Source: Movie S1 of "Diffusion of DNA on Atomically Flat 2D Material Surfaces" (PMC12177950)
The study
The authors place dye-labelled single-stranded DNA on flakes of hexagonal boron nitride (hBN), a layered, atomically flat crystal, and use single-molecule fluorescence and computer simulations to study how DNA interacts with the surface. No cells are involved.

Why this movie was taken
It is one of four time-lapse movies of DNA of different lengths (7, 15, 35 and 100 nucleotides) on hBN; this one is the 7-nucleotide strand. The DNA carries the dye Cy3, excited at 532 nm and shown in grey; spots are fluorescence from labelled molecules, although a few contaminant spots may also occur. The flake was exfoliated onto a glass coverslip and lies under buffer (10 mM Tris-HCl pH 8.0, 50 mM NaCl). The paper notes that bright spots can occur near the flake boundary. Single panel, wide-field epifluorescence; camera frame time stated as 100 ms. The printed clock runs from 00:00 to 00:50 (apparently min:s) over 255 frames, about 0.2 s per movie frame. Scale bar 10 µm.

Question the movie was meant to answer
How do individual 7-nucleotide DNA molecules behave on the hBN surface over time?

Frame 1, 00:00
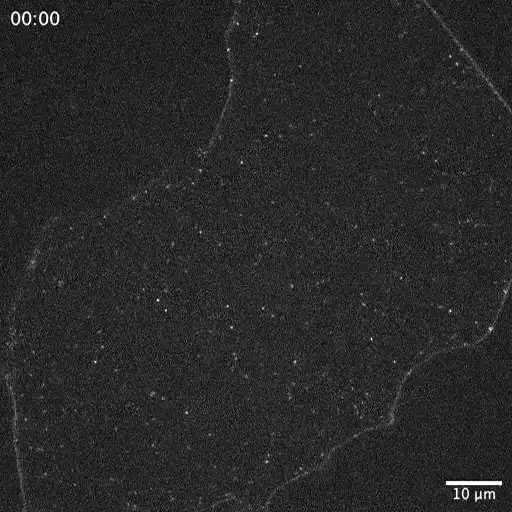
The system is a 7-nucleotide single-stranded DNA meeting an atomically flat hBN crystal under salty buffer. Each strand carries a Cy3 dye. In simulations on hBN and graphene, all bases lie parallel to the surface and stack on it, held strongly, yet single strands still diffuse very fast (PMC6787186). Holding to the surface and sliding along it are therefore separate properties: a 7-nucleotide strand could stay adsorbed and still move quickly, with something else, such as a defect, needed to stop it. With few bases it could also leave more easily; Cy3 itself may add to the grip. The movie will test whether molecules stay put, diffuse along the crystal, or come and go.

At the start, labelled molecules are already adsorbed, sparsely enough to be seen one by one. They lie mostly within the flake outline, and the glass outside is almost empty, as expected if negatively charged glass holds DNA poorly. Some molecules give compact spots, so they probably moved little during the exposure; others are dim or smeared into short clusters, perhaps because they moved, although weak signal could look similar. Strands free in solution would move too fast to form spots. The flake boundary glows as a thin line with a few brighter points, which could be DNA held at edges, contaminants or scattered light. One frame cannot separate mobile from trapped strands.

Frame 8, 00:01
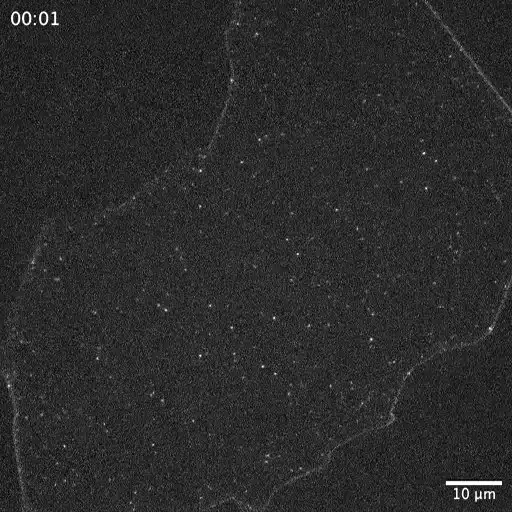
The 7-nucleotide strands are wandering along the crystal: over little more than a second most shift by a fraction of a micrometre to about a micrometre, and far fewer are replaced outright. From one frame to the next, 0.2 s later, about seven in ten spots have a spot within 0.7 µm, against roughly two in ten expected by chance, and nearly half of those lit at the start can be followed in small steps to the end. Only about three in ten are still within 0.4 µm of where they began, so the pattern looks reshuffled although many of the same strands are probably still there. Others do drop out or appear on empty crystal, by landing, leaving, a faster slide, or Cy3 blinking or bleaching. The overall number stays similar.

Some of the faint dotted streaks, which change from frame to frame, may be molecules moving and pausing during one exposure.

A minority behaves differently: several spots inside the flake and the brightest boundary points keep their positions while their brightness fluctuates. Those could be strands caught at defects or steps, but fixed contaminants remain possible. The glass is still almost empty, so the DNA stays on the crystal.

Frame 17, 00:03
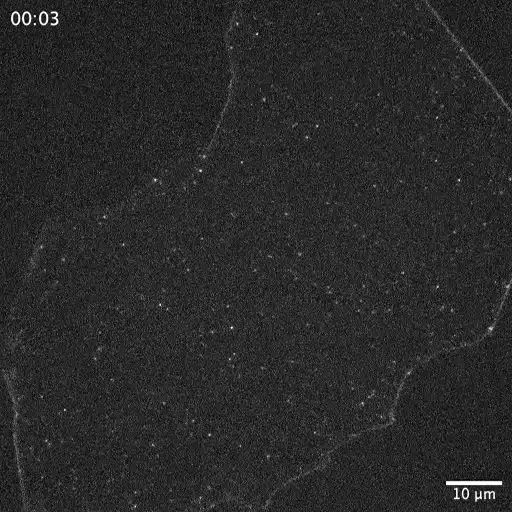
The 7-nucleotide strands go on wandering at a similar pace, with no lasting trend in number, so they are mobile on the crystal but mostly not lost from it. About half of the spots can be followed in sub-micrometre steps across these two seconds. Dwell times vary all the same. In mid-flake, one labelled molecule appears, stays for two consecutive frames and is gone by the next. Another remains in place for well over a second, then vanishes in a single step between neighbouring frames. That could be desorption, a fast hop, or Cy3 blinking or bleaching.

A few sites do not move: one mid-flake spot stays lit throughout, while another nearby dims and brightens at the same position. The flicker could come from Cy3 blinking, brief escapes or successive strands landing on a sticky defect.

Spots also recur along the same short line just inside the lower boundary, more like strands repeatedly pausing at a step or wrinkle than like one molecule crossing open crystal. A short curved trace in the upper flake may instead record sliding during one exposure.

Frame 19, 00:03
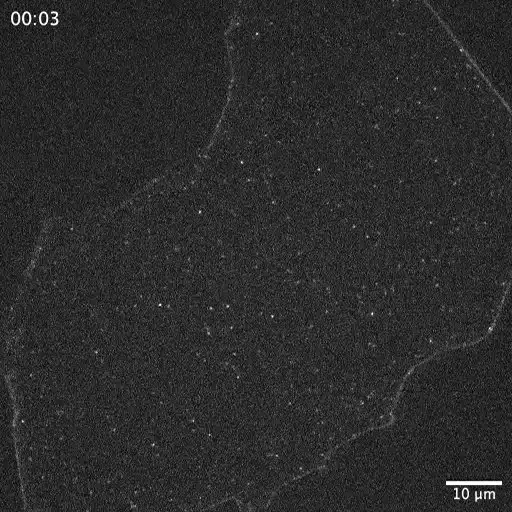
In about 0.4 s most of the 7-nucleotide strands shift by less than about a micrometre, while a smaller share drops out or appears, with no clear change in number. Roughly seven in ten spots can be followed through these three frames, so the quick reshuffling is mainly movement along the surface. One mid-flake molecule appears at 0.2 s and brightens at the same spot in the next frame. It may have landed or come to rest partway through the first exposure, though Cy3 fluctuation could look the same. A neighbouring site brightens as another fades, so brightness alone cannot time arrival or departure.

The edge is dynamic too. Two bright points along its irregular upper stretch vanish within one frame, and its glow becomes dotted or more continuous from segment to segment. This suggests strands visiting or sliding along the edge supply some of the light, with scattering as a possible background.

The curved trace in the upper flake is gone at once, consistent with brief sliding, whereas the short line inside the lower boundary lights up again, supporting repeated pausing there. A few mid-flake sites stay lit throughout.

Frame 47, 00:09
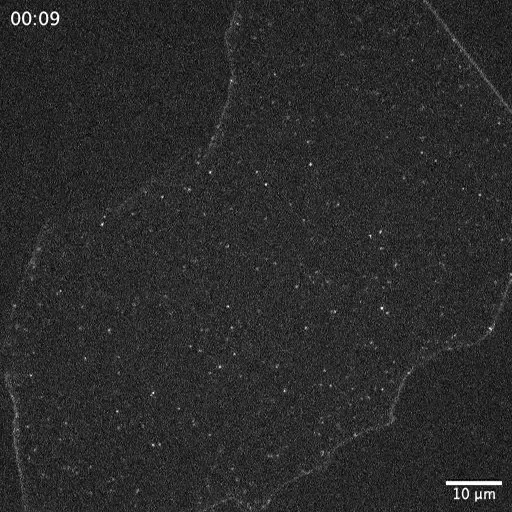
Two populations of 7-nucleotide DNA separate over these six seconds: most strands wander within a few micrometres of where they were, while a few are held at fixed sites. Spots on open crystal drift step by step, so after 5 s there is still a clear excess of spots within about 2 µm of earlier positions, as lateral diffusion slowed by traps would give. Their number shows no clear decline; some strands must also arrive or recover to balance losses.

Two sites, dark just before, light up at about 4 to 5 s and remain occupied nearly continuously through 9 s. Molecules probably landed or slid into local traps, such as lattice defects, and were held for several seconds. This late start argues against every fixed spot being a contaminant present from the outset, though a contaminant could also arrive.

Three older sites in mid-flake, spaced about 4 µm apart in a row, stay in place while brightening and dimming, through Cy3 fluctuation or replacement of strands. Their alignment might reflect a line defect, but three points cannot establish that.

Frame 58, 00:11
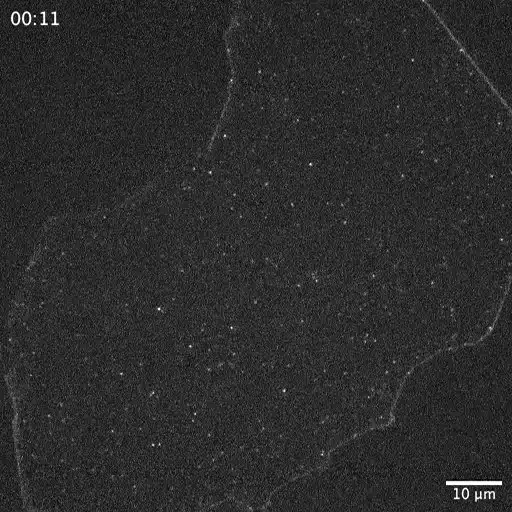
The 7-nucleotide strands keep wandering, and small patches show several of them sharing the same few micrometres. In mid-flake, a group of faint spots recurs through these two seconds while its members shift; two can be followed side by side, each moving within about 2 µm, so this is more than one strand. A second such group flickers nearer the lower boundary. Clusters of nearby weak traps would keep strands in such patches while letting them move.

Holding on the crystal remains uneven. One bright mid-flake molecule shines for about 0.6 s, drops close to background, then relights faintly at the same place by 11 s, so its sudden dimming was probably not a departure; Cy3 fluctuation, a brief hop away or a new visitor could each explain it. A fixed site about 5 µm away dims, recovers and is again near background at 11 s, which likewise need not mean that its strand has gone. Several fixed sites stay occupied, and one is brighter at the end, so immobilised strands or contaminants still coexist with the mobile majority.

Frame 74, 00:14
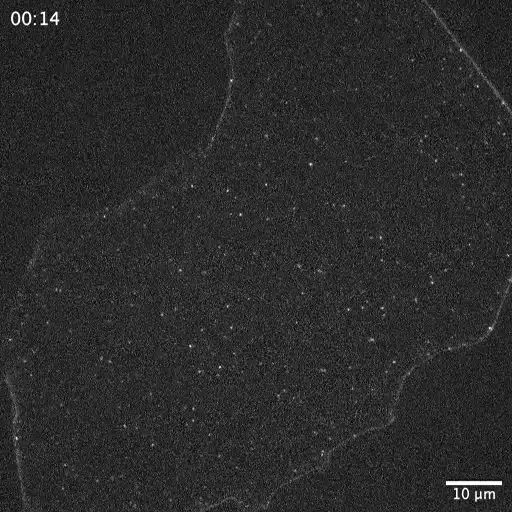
The 7-nucleotide strands still wander over these three seconds with no clear net loss. A bright molecule in the lower mid-flake, already seated at the same place since about 4 s, stays bright for two more seconds, then dims after 13 s. It drops close to background for a moment but flickers back weakly at the same position by 14 s, so Cy3 fluctuation or a loosening hold fits better than clean departure.

The mid-flake patch of wandering spots recurs throughout, flares about midway, later stretches into a short row, and is faint by 14 s. Different spots in it can be followed for one to several seconds each, so several strands are moving among a cluster of weak traps. Nearby, a chain of spots several micrometres long stands out near 13.5 s. Separate strands can be followed for seconds at points along it, before and after, so the chain is mostly several neighbours lit together, not one fast hopper crossing in a single exposure.

At least three other sites stay occupied throughout, so strong traps or fixed contaminants still hold a minority while their surroundings move.

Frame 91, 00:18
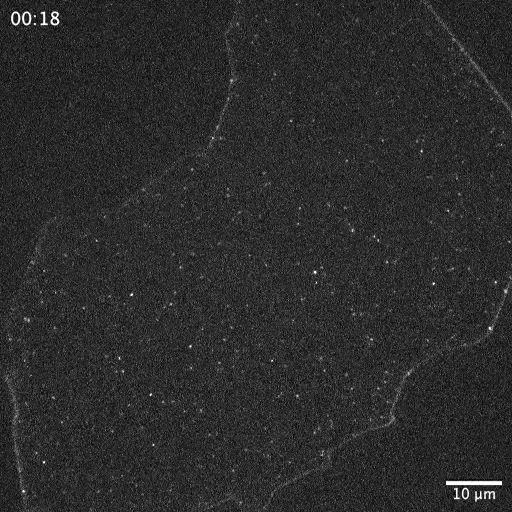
The 7-nucleotide strands keep wandering without obvious net loss, and several share a line across the crystal. In the central-right flake, spots lie along a diagonal roughly 10 µm long, with different points lit each time. The diagonal carried spots before 16 s too; it is somewhat busier now. Several strands can be followed at once along it, each moving over about 1 to 4 µm for seconds, so a step, wrinkle or band rich in traps probably keeps a number of strands near it; one strand running its length is not needed.

The wandering mid-flake patch also changes: it is a loose, dim row at 15 s, then a compact bright spot by 17 s that still holds its place at 18 s. A strand that had been moving there over about a micrometre has probably come to rest in a stronger trap.

Holding is still reversible. Another molecule stays put from 14 s, is bright near 16 s, dims by 17 s and is no longer distinct at 18 s, through departure or Cy3 loss. At least two other interior sites outlast it, one fluctuating in brightness.

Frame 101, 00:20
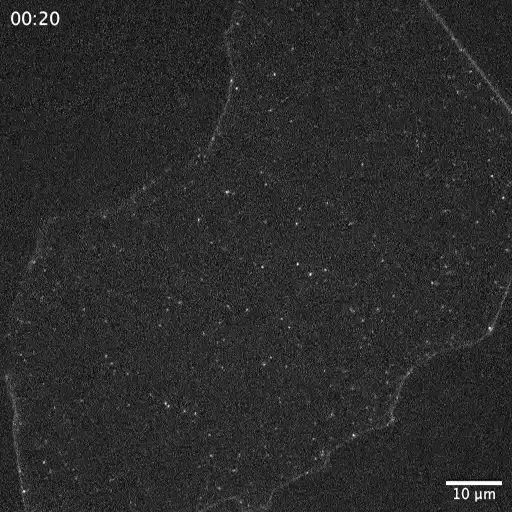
The 7-nucleotide strands keep wandering, and holding that looked firm at 18 s proves loose. The compact bright spot in the mid-flake patch dims within a few frames, and a bright spot then occupies a point about 1 µm away and is still there at 20 s. The steps join into one continuous path, so the strand probably hopped to a neighbouring trap and settled again without leaving the crystal, although a close visitor could have taken over. Other spots lit up to about 3 µm away at 20 s are separate strands.

Capture and loss both continue. In the left half of the flake, a molecule keeps one position with steady brightness for over two seconds, then dims in one step near 19.6 s, through departure or Cy3 loss. Near the right side, another appears around 19 s and is still in place at 20 s, having probably landed or slid into a trap.

The central-right diagonal keeps lighting at changing points, consistent with several strands pausing along it. A longer-lived interior site nearby stays occupied but dims, sometimes with a companion under 1 µm away.

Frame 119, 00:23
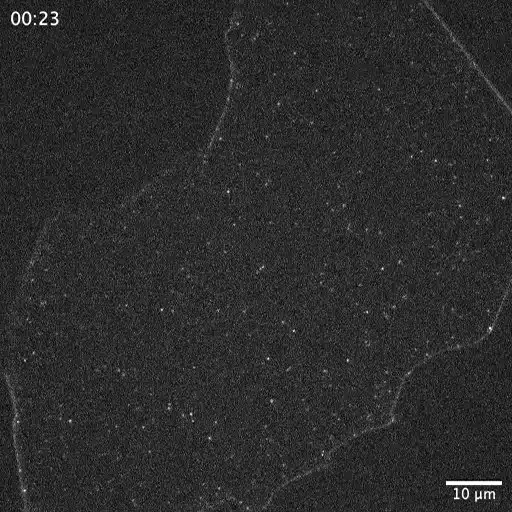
The 7-nucleotide strands keep wandering over the hBN with no clear net loss, while particular places on the crystal light again and again, which suggests that local traps outlast any one stay. Toward the right of the flake, two spots about 3 µm apart light from about 21 s, and their relative brightness switches before both show at 23 s. In the lower flake, spots 4 to 5 µm apart fade and return near the same positions. Short excursions from a trap, successive visitors and Cy3 blinking all remain possible.

Loose holding also appears as small shifts, the commonest kind of movement here: in the lower mid-flake, a spot stays within about 1 µm for just over a second, shifting slightly, then is gone by 23 s. The wandering patch keeps flickering but is barely distinct at the end.

A nearby mid-flake site stays lit but fluctuates, flares near 23 s, then has a close companion, perhaps from a short hop or a second strand. Another site near the right boundary also remains occupied.

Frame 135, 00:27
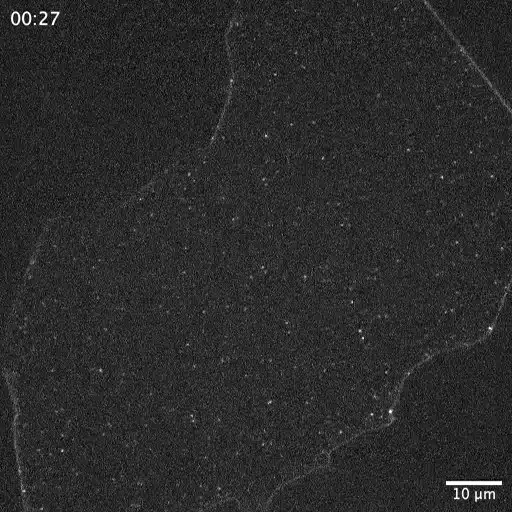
A 7-nucleotide strand has probably been caught at a corner of the lower-right flake edge, while most others go on wandering with no clear net loss. A bright point there switches on in one frame at 24.4 s and then holds its place at almost constant brightness through 27 s. A companion about 3.5 µm inside the edge lights in the same frame and stays, with fluctuation. Edge atoms or a fold could offer extra binding at the corner, though an arriving contaminant remains possible; the shared start may be chance.

Local traps inside the flake are again reused. Two mid-flake sites about 2.5 µm apart recur; one flares near 26 s and is dim by 27 s, as successive visitors or Cy3 fluctuation would produce. By contrast, an interior site toward the upper right that had been lit almost since the start turns faint from about 25 s, so even a very persistent site can empty or go dark.

Elsewhere, a molecule in the lower mid-flake is gone by 24 s, and two spots just over 1 µm apart both become bright at 27 s, probably two strands, since both stay visible together for several frames.

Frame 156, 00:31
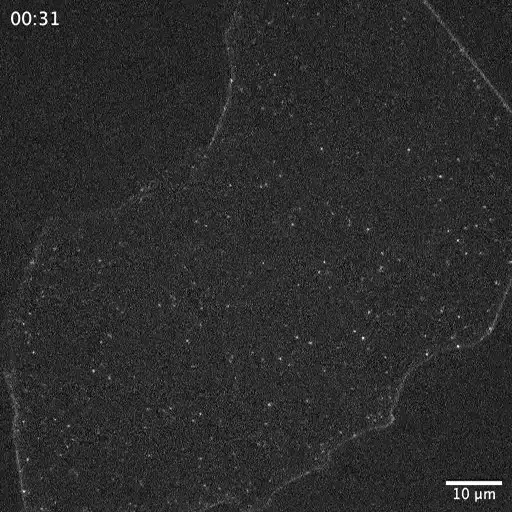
The 7-nucleotide strand apparently caught at the lower-right flake corner is lost, so even edge holding is temporary. The corner point stays evenly bright to 28.2 s, falls to background between two frames and has not returned by 31 s, after a stay of about 4 s. Such a single step fits release from an edge trap, but loss of one Cy3 by bleaching would look the same. The companion inside the edge stays for about two more seconds, so the two sites probably emptied independently. Two other edge points are bright at 31 s.

Traps inside the crystal show different dwell times. Of the two lower mid-flake neighbours about 1.4 µm apart, one is lost by 28 s; the other is dark from about 29 to 30.6 s, then relights at the same position, through rebinding or Cy3 recovery. A site about 7 µm away, lit since 26 s, blinks off briefly after 30 s, returns, and is dark in the last frame, so that darkness may also be a blink. The interior site toward the upper right stays faint through nearly all these seconds, with one short flash. Elsewhere strands keep wandering in sub-micrometre steps, with no clear net loss.

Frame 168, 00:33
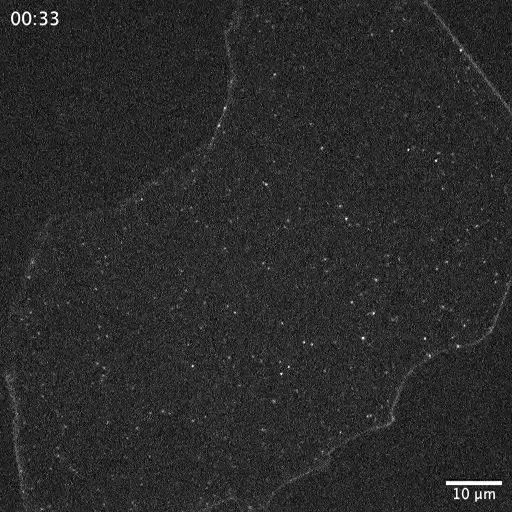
Most 7-nucleotide strands keep wandering over the hBN, with no clear net loss, while several traps hold or relight. In the right half of the flake, the site that was dark at 31 s relights at the same place within 0.2 s and keeps its position through 33 s. Such a short gap fits Cy3 blinking or a very brief escape better than a new capture. About 7 µm away, the lower mid-flake site that had relit before 31 s dims just before 33 s, then is bright again. Cy3 fluctuation or rapid replacement would explain that better than permanent loss.

Some holding remains loose. Two neighbours left of that site stay 1.5 to 2.5 µm apart, but one shifts by about 1 µm between frames, as a strand hopping among nearby traps would, although successive visitors remain possible.

Of the two edge points bright at 31 s, one stays lit while the other drops out and returns at the same place, probably through rebinding or blinking. Along the upper-left edge, two bright points about 3 µm apart mark sites that were dim at 31 s, perhaps new edge captures.

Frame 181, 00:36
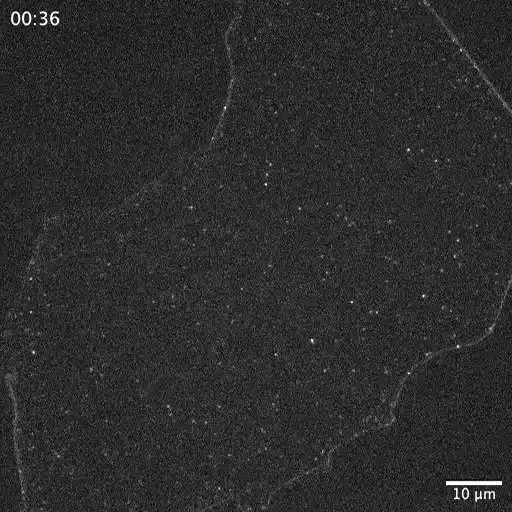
The 7-nucleotide strands keep wandering with no clear net loss, and even steady traps flicker. The lower mid-flake site that dimmed near 33 s fluctuates again, gains a companion just under 2 µm away near 35 s, then is dark at 36 s while faint light remains at the companion's position. A strand hopping between neighbouring traps would do this, as would separate visitors or Cy3 bleaching. About 5 µm from it, a bright spot dims at 34 s, leaving a weak pair of spots about 1 µm apart.

Capture also continues. Farther right, a molecule appears within about 0.4 s near 34 s and stays put through 36 s. To the left, light in a patch seen as two neighbours at 33 s disappears, returns slightly shifted, and is compact and bright by 36 s, probably as the strands there move among nearby traps, or from a new arrival.

The interior site toward the upper right is lit again but dims for just under a second near 34.5 s before recovering. One lower-right edge point stays distinct. Of the two upper-left edge points, one persists and the other fades.

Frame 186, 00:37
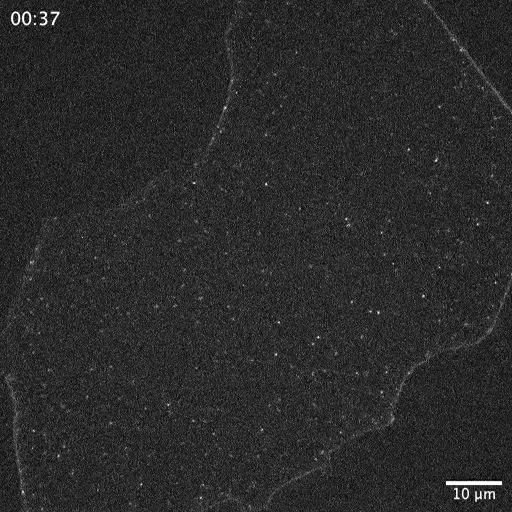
The 7-nucleotide strands keep wandering with no clear net loss, and within one second trapped strands can be seen to loosen, shift and brighten again. The compact bright spot left of centre in the lower mid-flake dims within about 0.2 s, becomes faint, then gives way to two spots about 1.5 µm apart by 37 s. A strand probably loosened and hopped between neighbouring traps within the exposure, although two separate visitors would look similar.

To its right, at or very near the long-lived site that was dark at 36 s, light appears in one frame, weakens and returns. Its darkness therefore was not permanent; blinking or rapid rebinding both fit. The weak pair nearby also drops out briefly and relights, ending brighter and slightly farther apart.

The lower-right edge point that had stayed lit goes dark near 37 s, through release or Cy3 loss, while the brighter upper-left edge point persists. The molecule captured near 34 s still holds its place.

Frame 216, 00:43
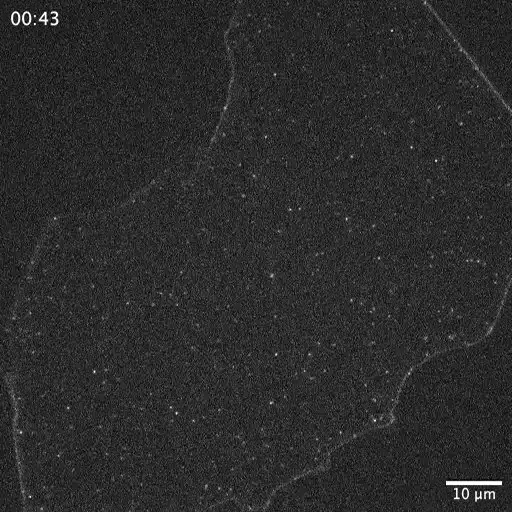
The 7-nucleotide strands keep wandering over the hBN with no clear net loss, and one group marks out a short line near the right side of the flake. Light shows at one end of it from 38 s and at the other by 39 to 40 s, then a row of spots up to about 3 µm long recurs from 40 to 43 s. Both ends and points between them are lit in the same frames and can be followed side by side for seconds, so several strands are pausing along it, perhaps at a step or row of defects; one strand running back and forth would not suffice.

Other holding ends or renews. The molecule captured near 34 s stays put through 39 s, is dim and slightly displaced at 40 s, and is absent from 41 s, so it probably loosened before leaving, though bleaching is possible. The weak pair nearby is dark at 38 s and relights by 42 s. Toward the upper right, one interior site stays lit throughout, so a strong trap or contaminant remains possible. About 3.5 µm inside the lower-right corner, a bright spot appears at 41.4 s, about 1.5 µm from the earlier companion's site, and holds still.

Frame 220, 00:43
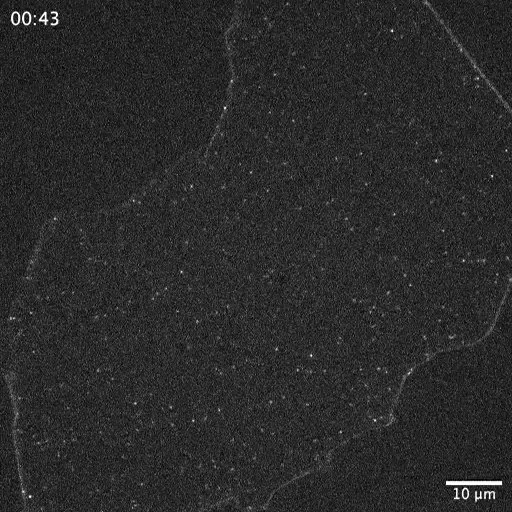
Over less than a second most of the 7-nucleotide strands shift a little without disappearing: about six in ten can be followed in sub-micrometre steps through these five frames, and others leave, appear or blink, with no clear net loss. One mid-flake molecule is gone from the very next frame, about 0.2 s later. Another, about 17 µm away, keeps its position throughout and dims only in the last frame. In the lower mid-flake, a bright spot lasts two frames, weakens, then light recurs about 1 µm away, consistent with a short hop or a new visitor.

The line near the right side stays occupied at its outer end, while a bright spot twice occupies one point about 1 µm beside it, on in one frame, dim in the next and on again. The traps there may therefore form a narrow patch, not one clean line defect. In the lower mid-flake, another row about 5 µm long lights at changing points, possibly more repeated pausing. The spot inside the lower-right corner, the upper-right interior site and an upper-left edge point all persist.

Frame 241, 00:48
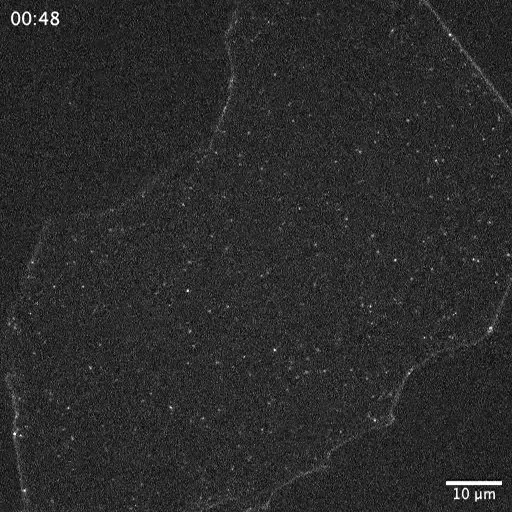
The 7-nucleotide strands keep wandering with no clear net loss. Near the left edge, a small cluster of spots merges into one very bright spot at 46.6 s, then within 0.2 s becomes a pair about 1 µm apart that keeps flickering there past 47 s. Two or more strands probably came close together and moved apart among neighbouring traps, though Cy3 fluctuation could contribute. In the left-centre, by contrast, a molecule first seen at 47 s holds its place at steady brightness through 48 s, and a trap farther down is lit at each time examined, with uneven brightness.

Edges also relight. A point at the lower-right bend is bright by 46 s and again at 48 s, and points on the left and upper-right edges are bright at 48 s. The longer-lived upper-left edge point has dimmed, so release, blinking or bleaching reaches it too.

In the right-side group, a strand stays on the off-line point from about 44 to 46 s, then that point empties while the row stays lit, supporting a narrow patch of traps. The upper-right interior site falls to near background for about two seconds from 44 s and then recovers at the same place. The spot inside the lower-right corner remains occupied.

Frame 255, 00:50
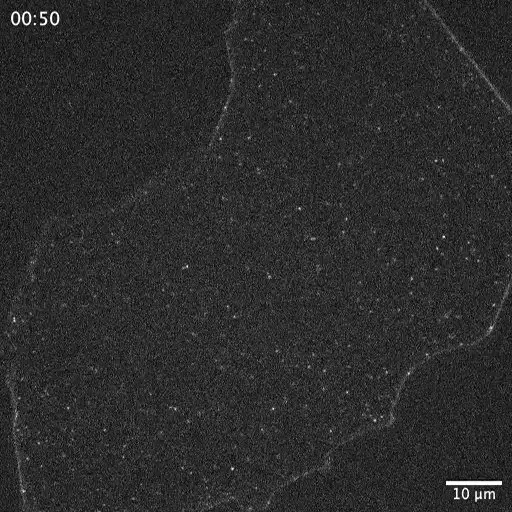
The 7-nucleotide strands are still wandering, pausing and occasionally coming or going as the movie ends, with no clear net loss after 50 s. The left-centre molecule caught at 47 s drops out in one step near 49 s, while a site about 4.5 µm away becomes brighter and stays lit. Both were briefly lit together, so a single hop between them is unlikely. In the lower mid-flake, another molecule appears by 49 s and keeps its place to the end. Meanwhile a bright mid-flake arrival lasts well under a second.

Edge points on the left and upper right go dark and the lower-right bend dims, through release or Cy3 loss. The spot inside the lower-right corner and the upper-right interior site remain, as strong traps or contaminants.

Overall, most strands stay on the hBN for seconds and move along it in small steps, spreading at about 0.1 µm²/s, while traps slow or stop them. Mobility here therefore reflects easy sliding between traps more than loss from the surface. Landing, leaving, Cy3 blinking and bleaching cannot be told apart at the end of a stay; the longer strands can test whether more bases slow the motion.

